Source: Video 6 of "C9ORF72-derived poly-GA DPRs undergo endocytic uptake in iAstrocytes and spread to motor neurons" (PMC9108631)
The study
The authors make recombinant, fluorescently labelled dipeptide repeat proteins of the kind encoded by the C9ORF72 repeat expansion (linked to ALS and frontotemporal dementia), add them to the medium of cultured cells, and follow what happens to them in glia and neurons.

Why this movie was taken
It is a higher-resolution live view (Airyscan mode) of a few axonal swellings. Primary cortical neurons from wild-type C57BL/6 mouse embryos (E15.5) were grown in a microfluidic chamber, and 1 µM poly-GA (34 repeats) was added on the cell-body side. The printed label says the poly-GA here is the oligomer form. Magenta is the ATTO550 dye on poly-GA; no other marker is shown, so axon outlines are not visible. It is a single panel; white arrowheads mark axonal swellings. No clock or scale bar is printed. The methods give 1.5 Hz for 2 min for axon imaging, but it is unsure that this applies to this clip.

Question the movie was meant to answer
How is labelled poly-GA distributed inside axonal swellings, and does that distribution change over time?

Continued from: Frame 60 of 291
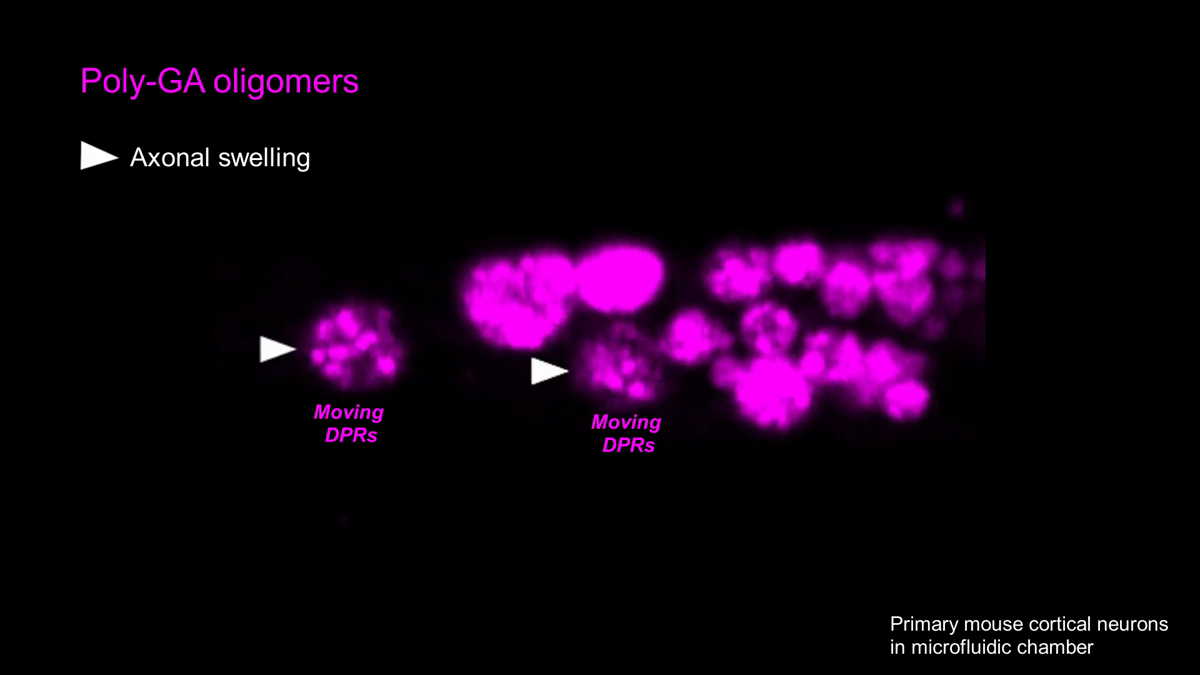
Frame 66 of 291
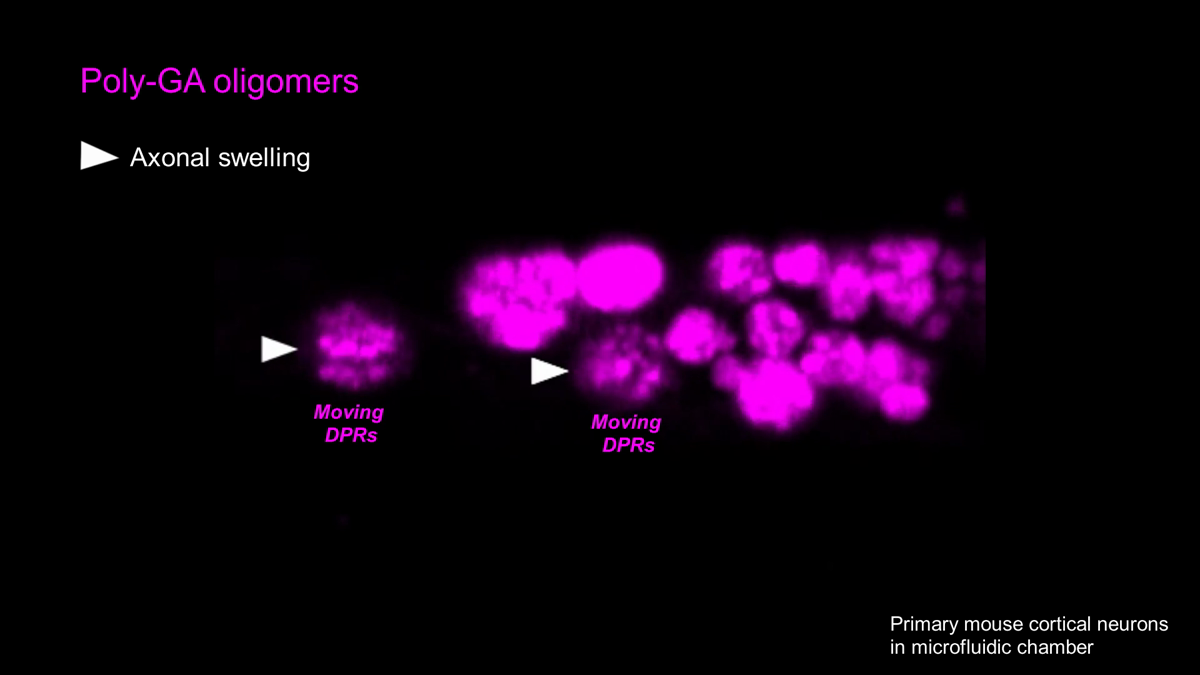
Poly-GA in the second arrowed swelling loosens its lower-side crowd again: bright puncta appear in the opposite half, spread out, and one prominent spot then sits near the centre. Any trapping there remains weak, and mixing without lasting fusion continues, although focus changes may contribute.

The first swelling passes from large clumps through evenly scattered round puncta and a finer haze, then ends with its label in side-to-side bands. I earlier read rows and rods as neighbouring vesicles touching, but puncta moving while the laser scans line by line could be smeared into similar shapes, so these need not be real chains.

The swelling above the crowded group's heaviest member keeps its shifting rim for most of the interval, then label partly covers the dim centre. A mobile unlabelled organelle, or puncta passing above or below one, could explain this. In the large neighbour, the lower mass narrows as clefts cut into its margins, supporting rearrangement at its edge around a more persistent core.

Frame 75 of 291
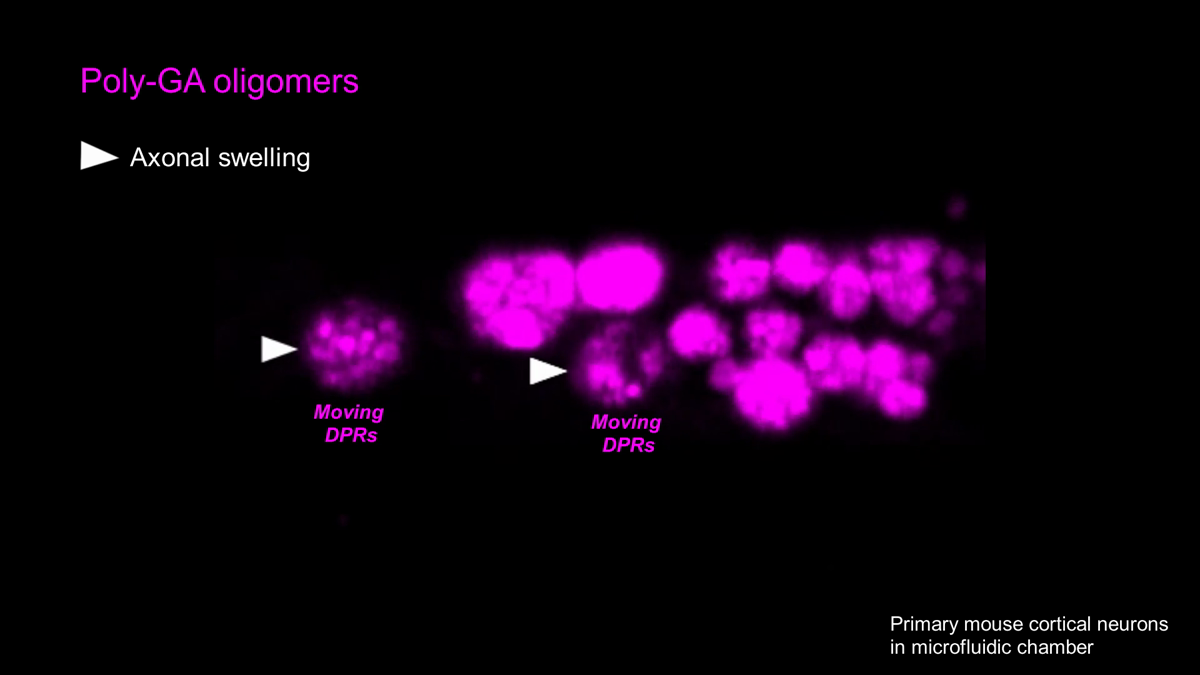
Poly-GA in the second arrowed swelling keeps mixing, but not evenly. Bright puncta sit at opposite sides, break into a fine scatter through most of the interior, then return to the lower half, leaving the upper part hazy. At the end one round punctum sits at about the same spot at the lower edge in three successive views, beside a renewed crowd nearest the arrowhead. Where most puncta shift at every step, such a pause suggests a vesicle briefly tethered or wedged there, though different puncta arriving at the same site would look identical.

The first swelling loses its bands by the next frame and ends with separate round puncta, so the bands were not stable chains; brief alignment or scan smearing remains possible. The faint punctum in the gap between the arrowed swellings stays at nearly one spot, so this lone particle is far less mobile than the swellings' contents and is neither entering nor leaving one.

In the swelling above the crowded group's heaviest member, the rim returns, becomes arc-like, then gives way to uneven speckle. Any organelle excluding poly-GA from its centre must therefore be mobile or intermittently out of focus. The large neighbour's lower mass persists below shifting clefts.

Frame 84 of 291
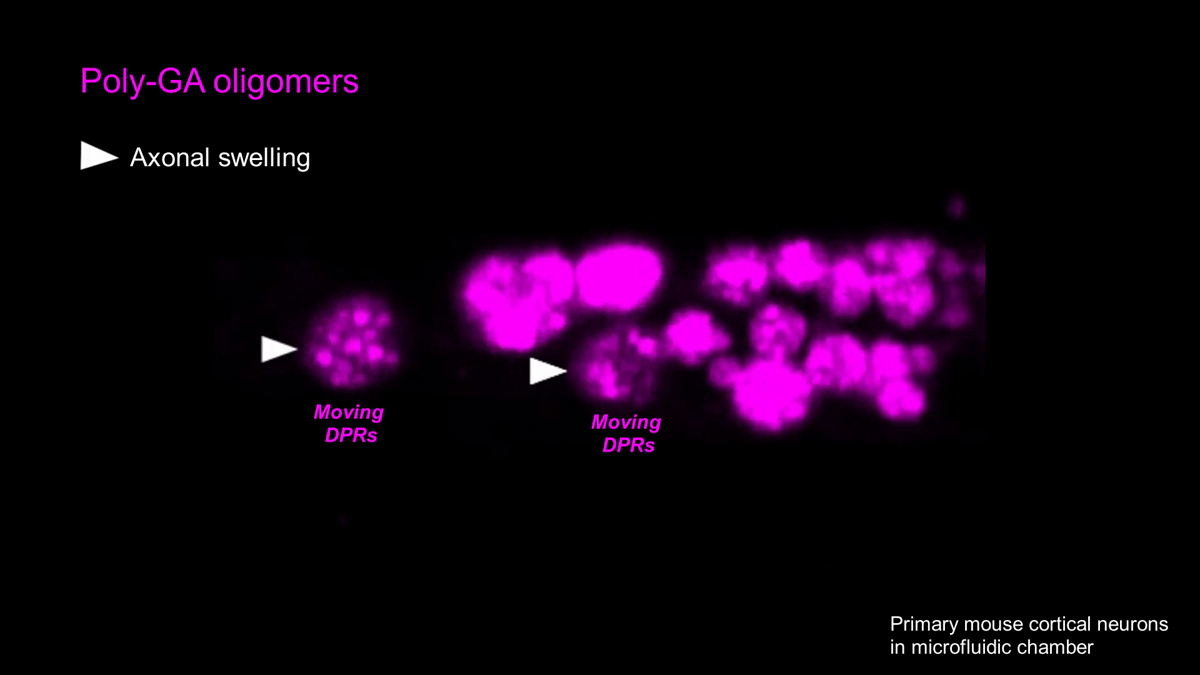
Poly-GA in the second arrowed swelling spreads out and then regroups, again without lasting fusion. Its bright puncta break into fine scatter and haze, a patch persists or re-forms nearest the arrowhead, and distinct spots later return at the lower edge and then at the opposite upper edge. The lower-edge punctum I thought might be tethered does not stay fixed, so any hold there was brief. The upper-edge spots lie beside another swelling, but none is seen crossing. The first swelling alternates between clusters and scattered spots, ending with well-separated round puncta, as expected of discrete vesicles or assemblies that touch and part.

In the large neighbour, the lower mass extends upward, recedes as speckle returns, then broadens into the left lobe beneath a dim gap. Material therefore rearranges well beyond its margin, although overlapping puncta and saturation could exaggerate the merging. The swelling above the crowded group's heaviest member regains a rim, now with speckle inside, so any excluded central region is incomplete or partly overlain by puncta.

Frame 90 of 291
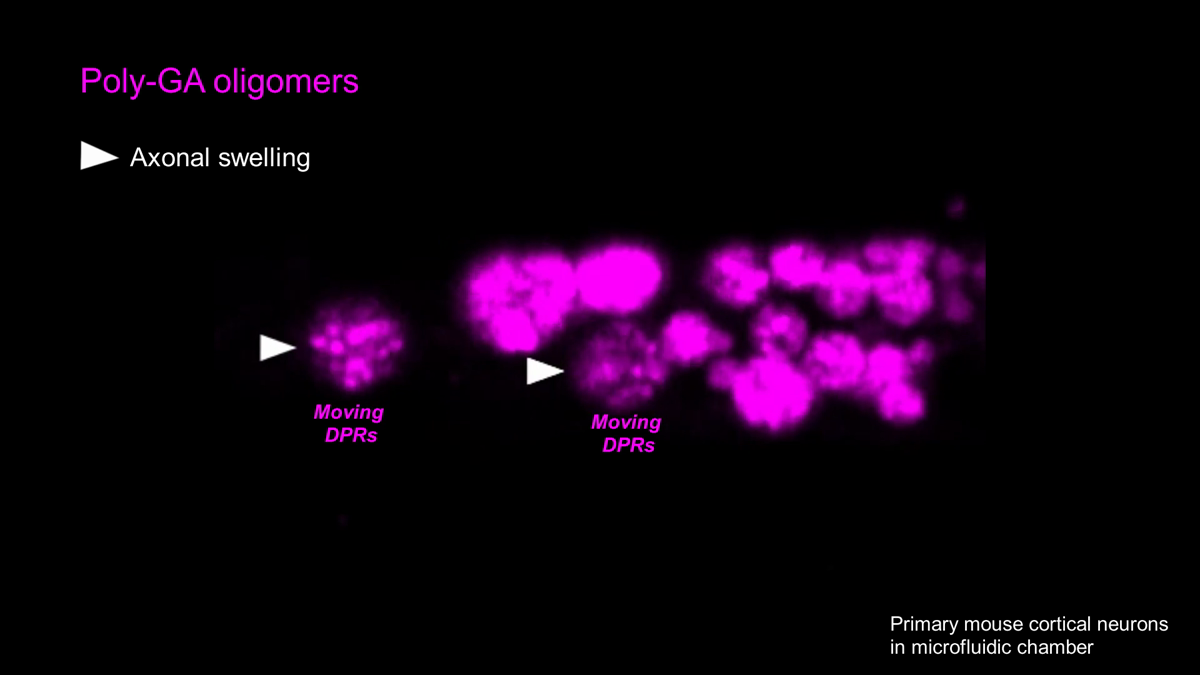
Poly-GA in the large neighbour loosens from the broad mass it had formed. The left lobe breaks back into speckle, dim clefts open through the upper part, and the lower mass shrinks to a compact, rounded remnant by the end. Because the merging reversed within a few frames, it was probably crowding or overlap of separate puncta rather than fusion. Only the small lower core remains a candidate for tightly held material.

The second arrowed swelling disperses its crowd nearest the arrowhead into scattered round puncta, so that side is now less than one and a half times as bright as the other, against two to three times for most of the earlier recording. A bright punctum then sits at nearly the same place on the opposite edge for two frames before fading into a dim, finely grained pattern. It may have paused against the edge and then moved away or out of focus; no exit is visible. The lasting haze could be blurred vesicles or finely dispersed peptide.

The faint punctum in the gap between the arrowed swellings, long almost still, drifts slowly back toward the first one without reaching it, so its movement can reverse. The first swelling keeps alternating between clumps and separate spots, with no sign of slowing.

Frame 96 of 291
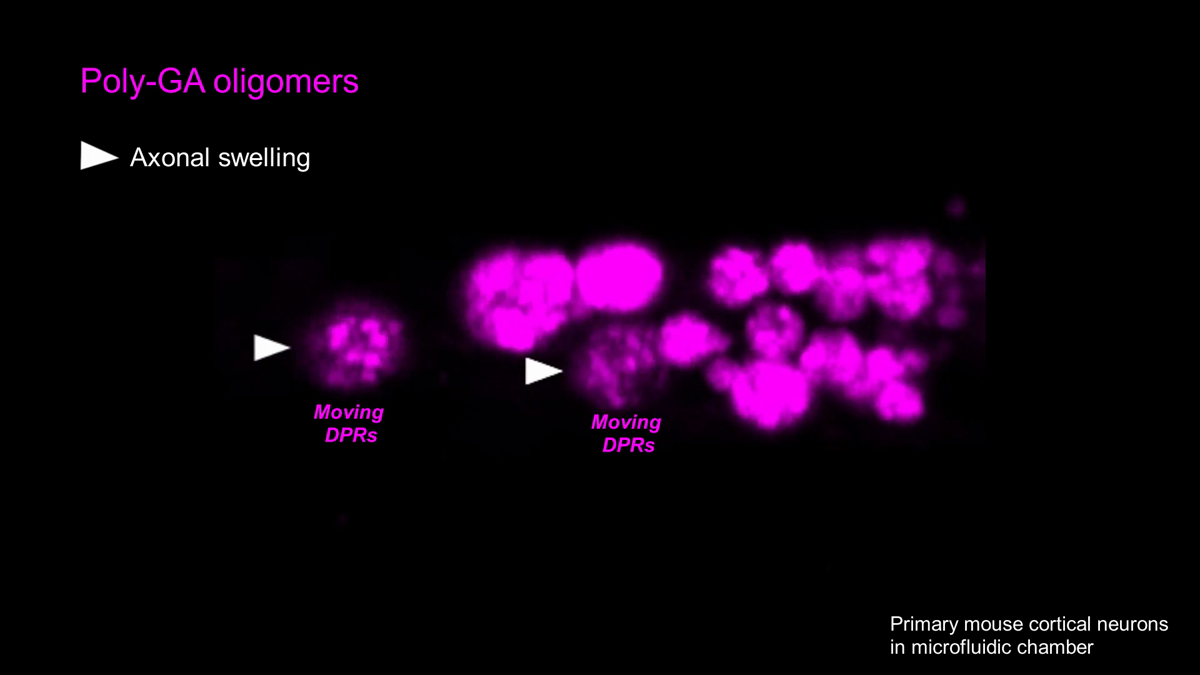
Poly-GA in the second arrowed swelling briefly gathers into a bright clump on its upper side, above a dim central gap, then breaks up within a frame into fine grains and haze. The clump's quick loss again fits puncta crowding and parting, or passing through focus, rather than fusing. The crowd nearest the arrowhead does not re-form here, so that site is not continuously favoured. The first swelling goes from spread-out puncta to a brief banded pattern, scatters, then ends with central clumps inside a hazy border.

In the crowded group, the swelling immediately beyond the heaviest one splits its near-continuous label into lobes separated by clefts for several frames, before they partly close. Even densely loaded interiors can therefore rearrange, probably as groups of packed vesicles, although overlapping swellings could look similar. The large neighbour's lower core widens again but persists, while the uniformly filled swelling shows no internal change.

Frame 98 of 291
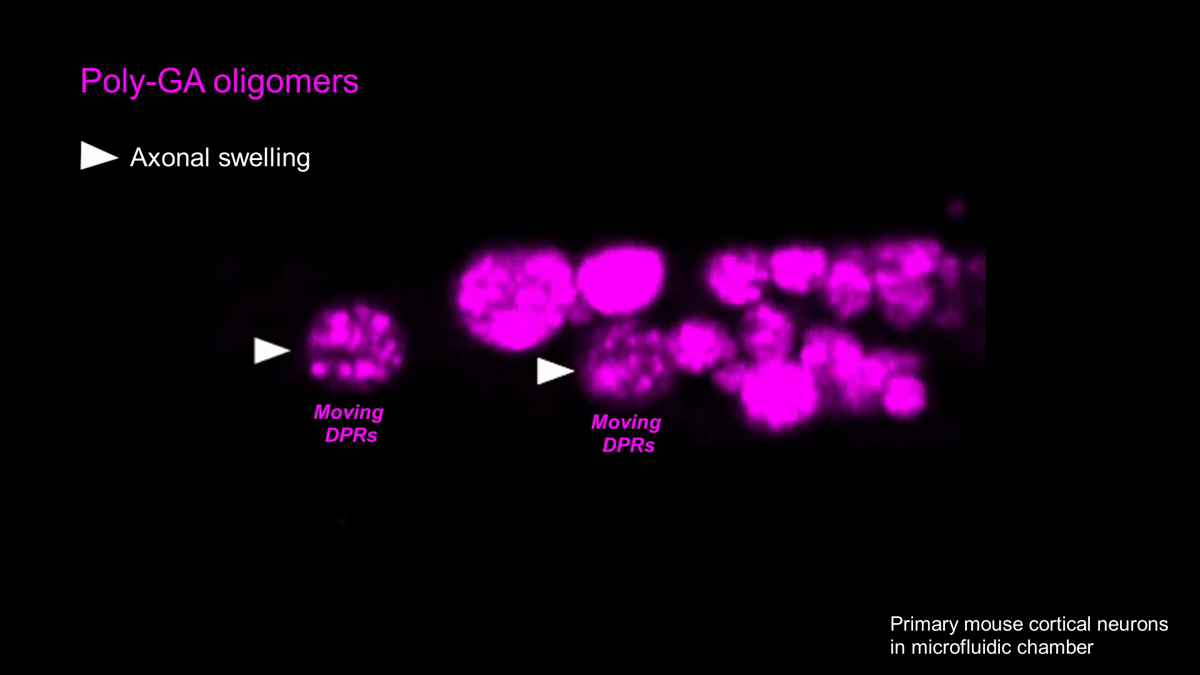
Poly-GA keeps mixing for one more step, then the apparent reorganization is the clip restarting. First, the clumps in the first arrowed swelling loosen into scattered puncta, while the swelling above the crowded group's heaviest member shows its dim interior again. Then every swelling changes position or shape at once, the second arrowhead jumps with its swelling, and the view matches the first frame far more closely than any two neighbouring frames match each other. As 291 frames equal three runs of 97, I read no fresh label or sudden transport here.

The restart allows a start-to-end comparison. Both arrowed swellings still held mobile puncta rather than one consolidated deposit, but the first had dimmed by about a tenth and the second by about a seventh, with their puncta fading roughly in step. The crowded group did not dim with them, so even bleaching of the whole field is not enough; a local focus change or loss of label could contribute. The second swelling had also lost its crowd nearest the arrowhead, so weak trapping there, if real, did not last. The swellings' centres moved by no more than a few percent of their width, and not all in one direction, so the axons probably shifted locally rather than the stage moving.

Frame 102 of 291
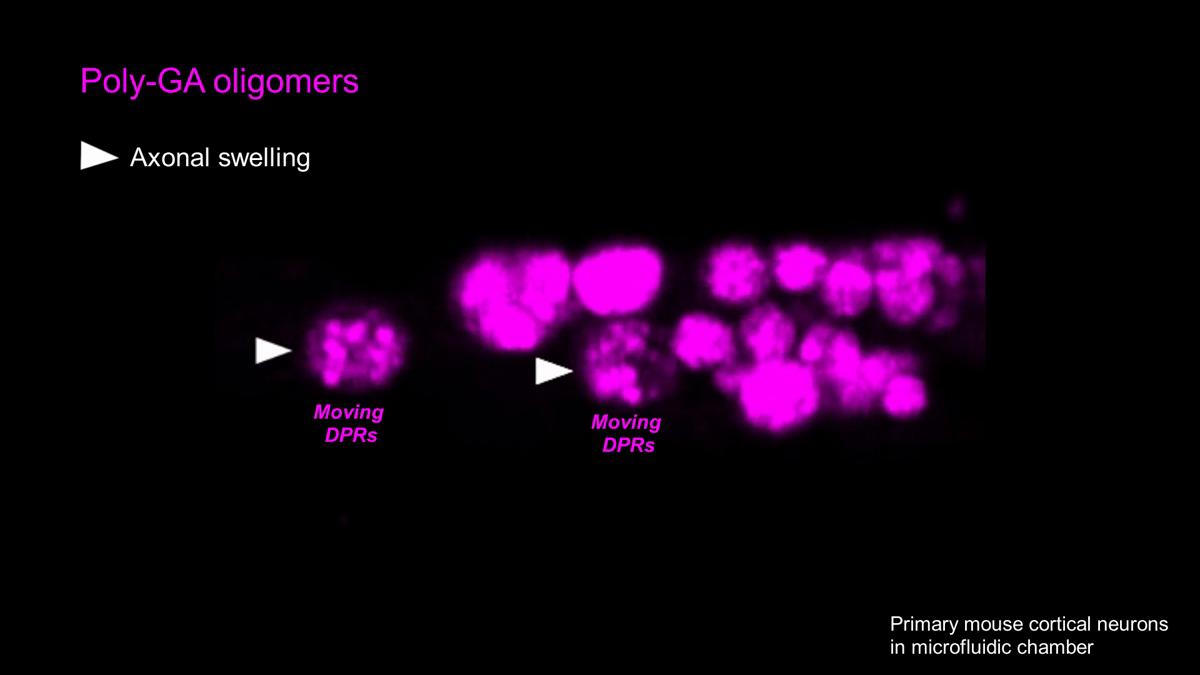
The same stretch of poly-GA mixing is playing again: the large neighbour passes from speckle to the three-lobed layout I described near the start. This agreement is therefore not independent evidence that the layout recurs in the axon.

Seen again, the second arrowed swelling has its patch nearest the arrowhead from the outset; it resolves into separate puncta and then bunches on the lower side, leaving the far side dim. Comparing this with the end of the pass, where both sides were about equally bright, shows that the uneven arrangement was lost during the recording rather than built up. In the large neighbour, the lower mass is also there from the beginning, and clefts sharpen around it while the upper contents rearrange, so it probably did not assemble during the recording. The first swelling's puncta scatter, briefly surround a dim centre and regroup, consistent with discrete mobile vesicles or assemblies.

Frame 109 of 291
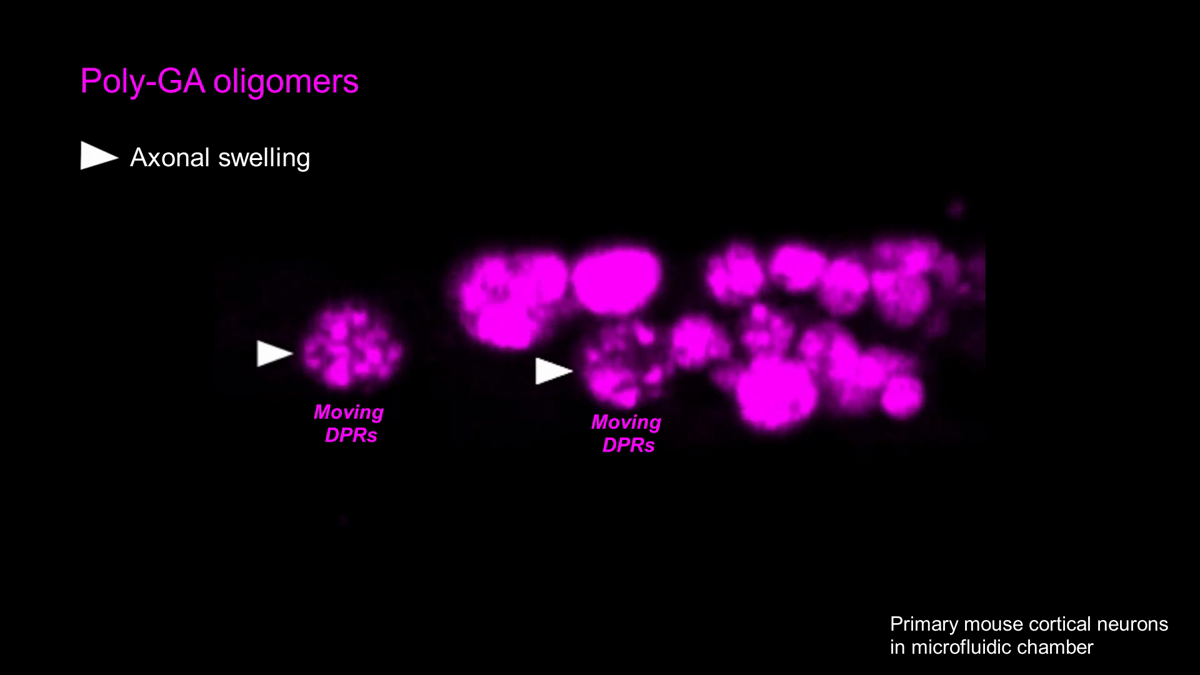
Poly-GA keeps mixing as the first pass replays: the large neighbour again goes from three lobes through a brief central gap to speckle above a solid lower mass, so this is not a new cycle in the axon.

The lower mass itself stays bright throughout; what changes is its border. As the gap opens, its upper edge blurs into the left lobe, and it stands out clearly again only a few frames later. Vesicles may be moving along the margin of a more tightly packed core, but saturation hides the core, so persistence alone does not establish a fixed deposit.

In the second arrowed swelling, the lower-side crowd loosens, briefly becomes a broad patch nearest the arrowhead, then breaks into separate puncta, ending with several near the edge around a dimmer centre. The first swelling likewise passes from a central clump to separate round puncta. Both fit discrete vesicles or assemblies that touch without fusing, though focus changes may contribute.

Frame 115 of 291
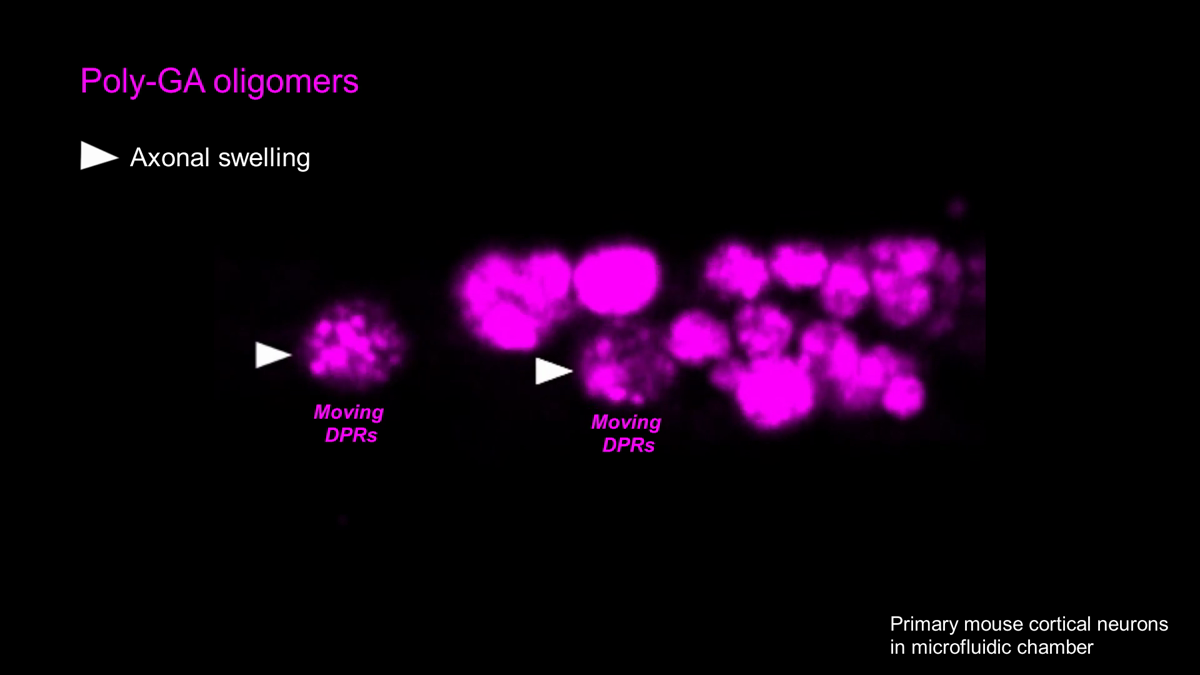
Poly-GA in the second arrowed swelling swings from a more even spread to a clearly lopsided one within about a frame, repeating a stretch already seen in the first pass. Even before that step the side nearest the arrowhead is the brighter one; its puncta spread most widely just beforehand, then crowd on the lower side while the rest fades to haze. A few small puncta remain in that haze to the end, so the dim region is not emptied or closed off; weak trapping or a focus shift could both explain the imbalance.

The first swelling forms a central clump that breaks up by the next frame, and it ends with bright round puncta on its arrowhead side and finer, dimmer ones opposite. In this swelling such lopsidedness soon passes and evens out over the pass, whereas the second swelling favours one side for most of it, so some local influence there remains likely.

In the large neighbour, a dim cleft opens along the top of the lower mass as speckle above blends into lobes. The mass persists, but its border is redrawn, consistent with packed vesicles shifting around a more stable core. No label visibly crosses between swellings.

